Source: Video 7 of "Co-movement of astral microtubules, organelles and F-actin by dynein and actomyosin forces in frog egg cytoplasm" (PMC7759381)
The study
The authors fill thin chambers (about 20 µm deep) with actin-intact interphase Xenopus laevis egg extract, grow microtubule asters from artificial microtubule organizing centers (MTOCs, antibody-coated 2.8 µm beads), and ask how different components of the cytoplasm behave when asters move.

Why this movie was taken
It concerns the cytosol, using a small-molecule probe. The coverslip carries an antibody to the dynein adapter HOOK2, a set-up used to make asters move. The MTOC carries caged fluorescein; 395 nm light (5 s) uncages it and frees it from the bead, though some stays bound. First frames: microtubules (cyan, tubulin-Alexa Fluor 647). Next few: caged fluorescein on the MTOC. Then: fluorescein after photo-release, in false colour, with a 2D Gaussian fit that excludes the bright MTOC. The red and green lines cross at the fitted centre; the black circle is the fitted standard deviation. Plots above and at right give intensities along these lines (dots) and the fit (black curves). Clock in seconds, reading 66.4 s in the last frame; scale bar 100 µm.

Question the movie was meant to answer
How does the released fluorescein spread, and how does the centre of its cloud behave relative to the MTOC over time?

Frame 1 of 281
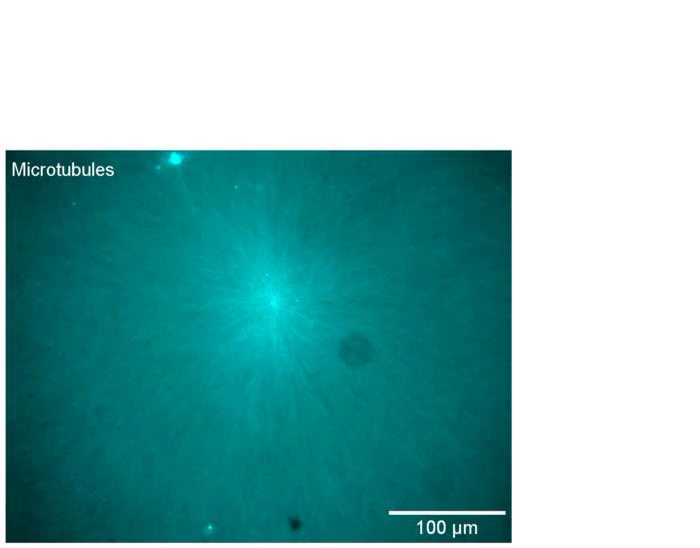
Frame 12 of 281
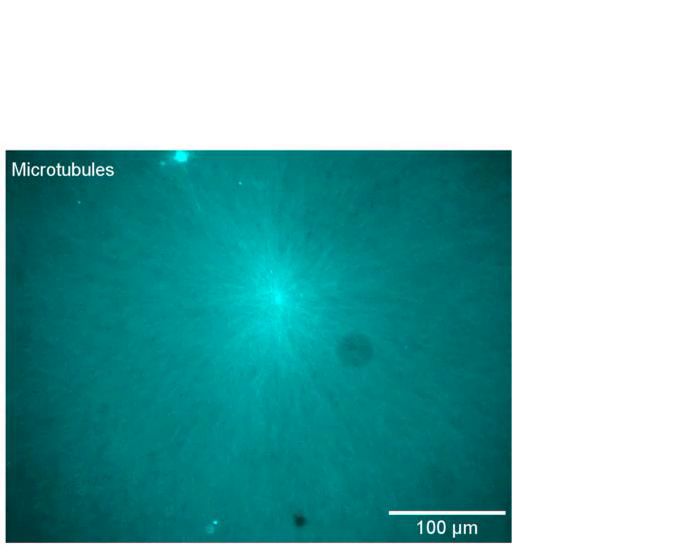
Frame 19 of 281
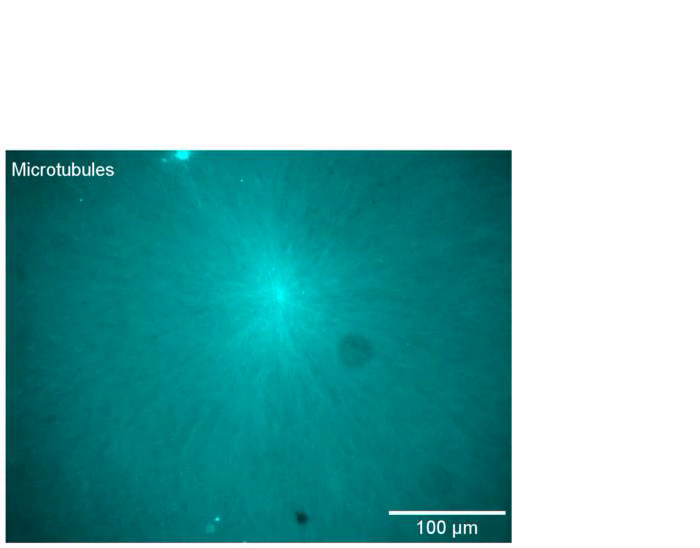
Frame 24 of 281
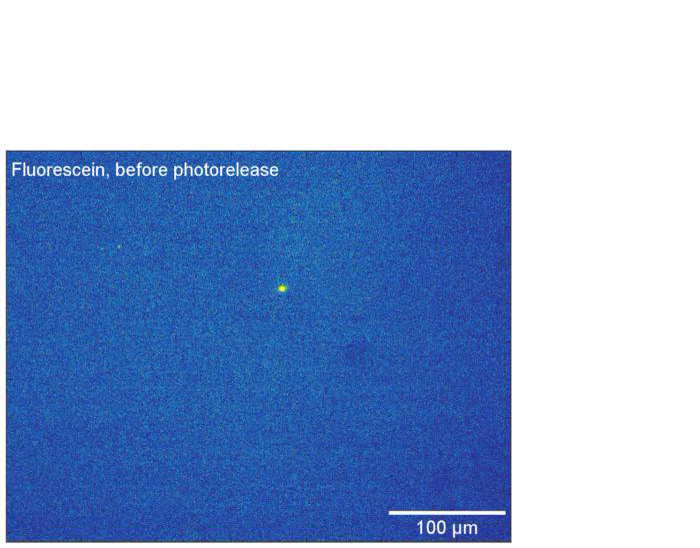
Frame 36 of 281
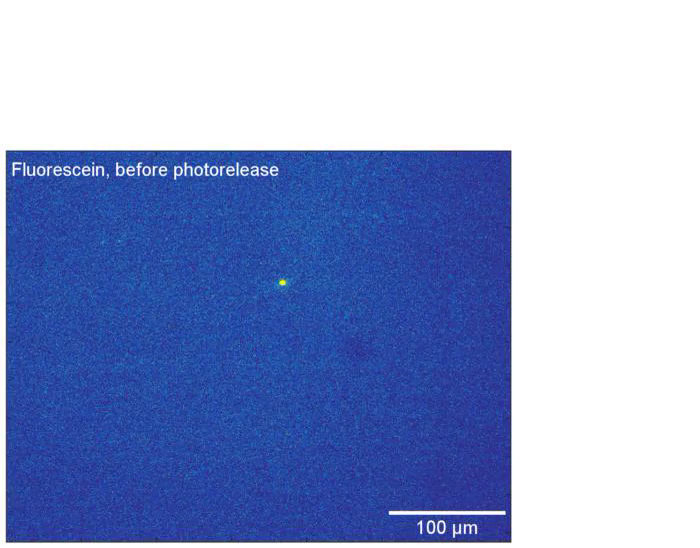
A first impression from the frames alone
The aster makes about one full, one-handed, nearly closed orbit without visible self-rotation. Joining the pre- and post-release segments shows more than 'reverses twice'. The MTOC heading turns in one rotational sense throughout: pre-release slide, sideways shift hidden by the title card, outward leg, turn at about 45 s, return leg. At 66.4 s the heading again matches the pre-release one, and the bead lies within roughly 5 µm of its place in frame 24. The bead-to-puncta vector keeps its length and orientation, so the gel translates round the loop without spinning. Stage drift would rarely close a loop. Inference: surface dynein pulling on an elastically held gel could give a limit-cycle orbit. A fixed handedness would suggest chirality in motors or microtubules, but one orbit cannot separate that from chance.

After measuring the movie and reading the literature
Dynein-pulled aster circles without spinning, as already published
In this movie one microtubule aster, on glass coated to recruit dynein motors, slides round a nearly closed loop about 24 by 35 µm across without turning on itself; the paper already reports such circular motion, and its movies do not support a fixed direction of circling.

Three things are untested here: I opened no dynein-inhibited or uncoated control movie, no movie tests the restoring force, and image parity is unknown.

The first reader's description holds for this aster, n = 1. I tracked the bead through every distinct frame before and after uncaging. Its heading turns in one sense, counter-clockwise on screen, by about 407°, of which some 127° is hidden by the title card and inferred. The loop is 24 by 35 µm, run at 0.9–1.5 µm/s. The bead ends 4.5 µm from its first fluorescein position, heading nearly the same way.

The aster translates and does not spin. Two faint puncta stay visible when frames are averaged in the bead's frame, but not in the lab frame; the line from the bead to the brighter one, about 145 µm long, turns only 0.6°. Most distant specks shift with the bead, while a dark disc stays put. The disc could be optical dirt, so stage drift is better excluded by Video 6, where motion strength varies with position from 0.53 to 1.02 of the asters' motion. In Video 6 one aster also shows no spin to frame 111; the other is inconclusive.

The orbit is ordinary for this assay. In Videos 5 and 6, 3 of 3 asters circle repeatedly. The paper reports circular translation 20–30 µm across at about 1 µm/s, in more than ten experiments, blocked by inhibiting dynein, and postpones the cause. Figure 4B plots several loops. That dynein drives it is the paper's result. A limit cycle is a reasonable reading, though orbit centres drift and one aster's path has cusps. Gel elasticity is conjecture.

Fixed handedness is not supported: on screen 3 asters turn clockwise and this one counter-clockwise. Figure 5F shows three clockwise arcs, but its left arc fits this movie to 0.57 µm only after mirror reflection and an unexplained 16° rotation, against 15 µm without reflection. The same transform places the fluorescein centres near the drawn crosses. So drawn handedness there should not be read literally, and senses cannot be compared between experiments without each camera's parity.

One lead goes beyond the text: in Video 6, one pair of asters about 280 µm apart circles in step, with the gel moving in phase. One connected gel would explain it, and it is mechanically unsurprising. Many isolated asters and pairs, filmed with a parity mark, would decide.

The nearest paper is the source itself; no follow-up was found in ten searches. What is added is small: no spin in this aster, and a warning about handedness.

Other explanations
1) Stage or chamber drift, about 2%. Against: lab-fixed disc; in Video 6 F-actin and DIC motion has position-dependent gain, 0.53–1.02, whereas stage motion would be uniform (some low-gain DIC patches track less well, correlation 0.75–0.83, but F-actin patches at 0.58–0.8 correlate 0.90–0.97); dynein dependence. 
2) Single chance loop or wandering, about 3%. For: one orbit in this file. Against: repeated loops in 3 of 3 asters of Videos 5 and 6. 
3) Intrinsic chirality of dynein or microtubules sets the sense, about 10%. For: same sense within each movie, and all three Figure 5F arcs share one sense. Against: 1 against 3 on screen across movies; Video 6 asters are coupled; cytoplasmic dynein moves helically in both senses. Untestable without camera parity. 
4) Rotation of the aster about its centre mistaken for translation, <2% for Video 7. Against: 0.6° over the loop. 
5) Splicing artefact: the join hides about 127° of turn, so 'full orbit' depends on it; the seen parts, 75° before and 205° after, turn the same way without it.

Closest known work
PMC7759381 (source, opened) is the nearest: same set-up, same circular translation, and very probably this same trace in Figure 5F-left. Left as new: only the absence of spin in this aster and the caution about handedness. PMC7616086, Swirling Instability of the Microtubule Cytoskeleton (opened, passages): theory of motor-driven oscillation and rotational flow in which initial conditions choose left or right; differs in that filaments are cortically clamped and the outcome is a swirling flow, not a translating free aster. PMC4137274, Bidirectional helical motility of cytoplasmic dynein (opened, passages): dynein moves helically in both senses, at bead-on-microtubule scale. PMC11297845, spindle oscillation model by cortical pullers (not opened, abstract opening only): oscillating poles, different geometry. Ten searches found no follow-up on the circular instability in the open collection.

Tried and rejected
A first rigid test of puncta used microtubule-channel specks near the on-screen label, found nothing reliable and locked onto the label; replaced by co-moving and lab-frame averages. Heading turns for the Video 6 asters (3.7 and 4.7) and position-phase turns (4.0 and 5.0) differ by one; position correlation peaks at zero lag, so I attribute the difference to cusps, without proof. Keratin polar registration in Video 6 (10° control recovered) gives ≤0.5° rotation to frame 111 for the upper aster, then about 2° with low correlation; the lower aster gave -10 to +1°, which does not support no-spin there but is noisy and cropped by the panel edge. The right-hand Figure 5F arc does not fit this movie either way (5.7 µm mirrored, 14 µm not). Reading Figure 5F at face value as three clockwise asters was rejected because the left arc fits this movie only when mirrored.

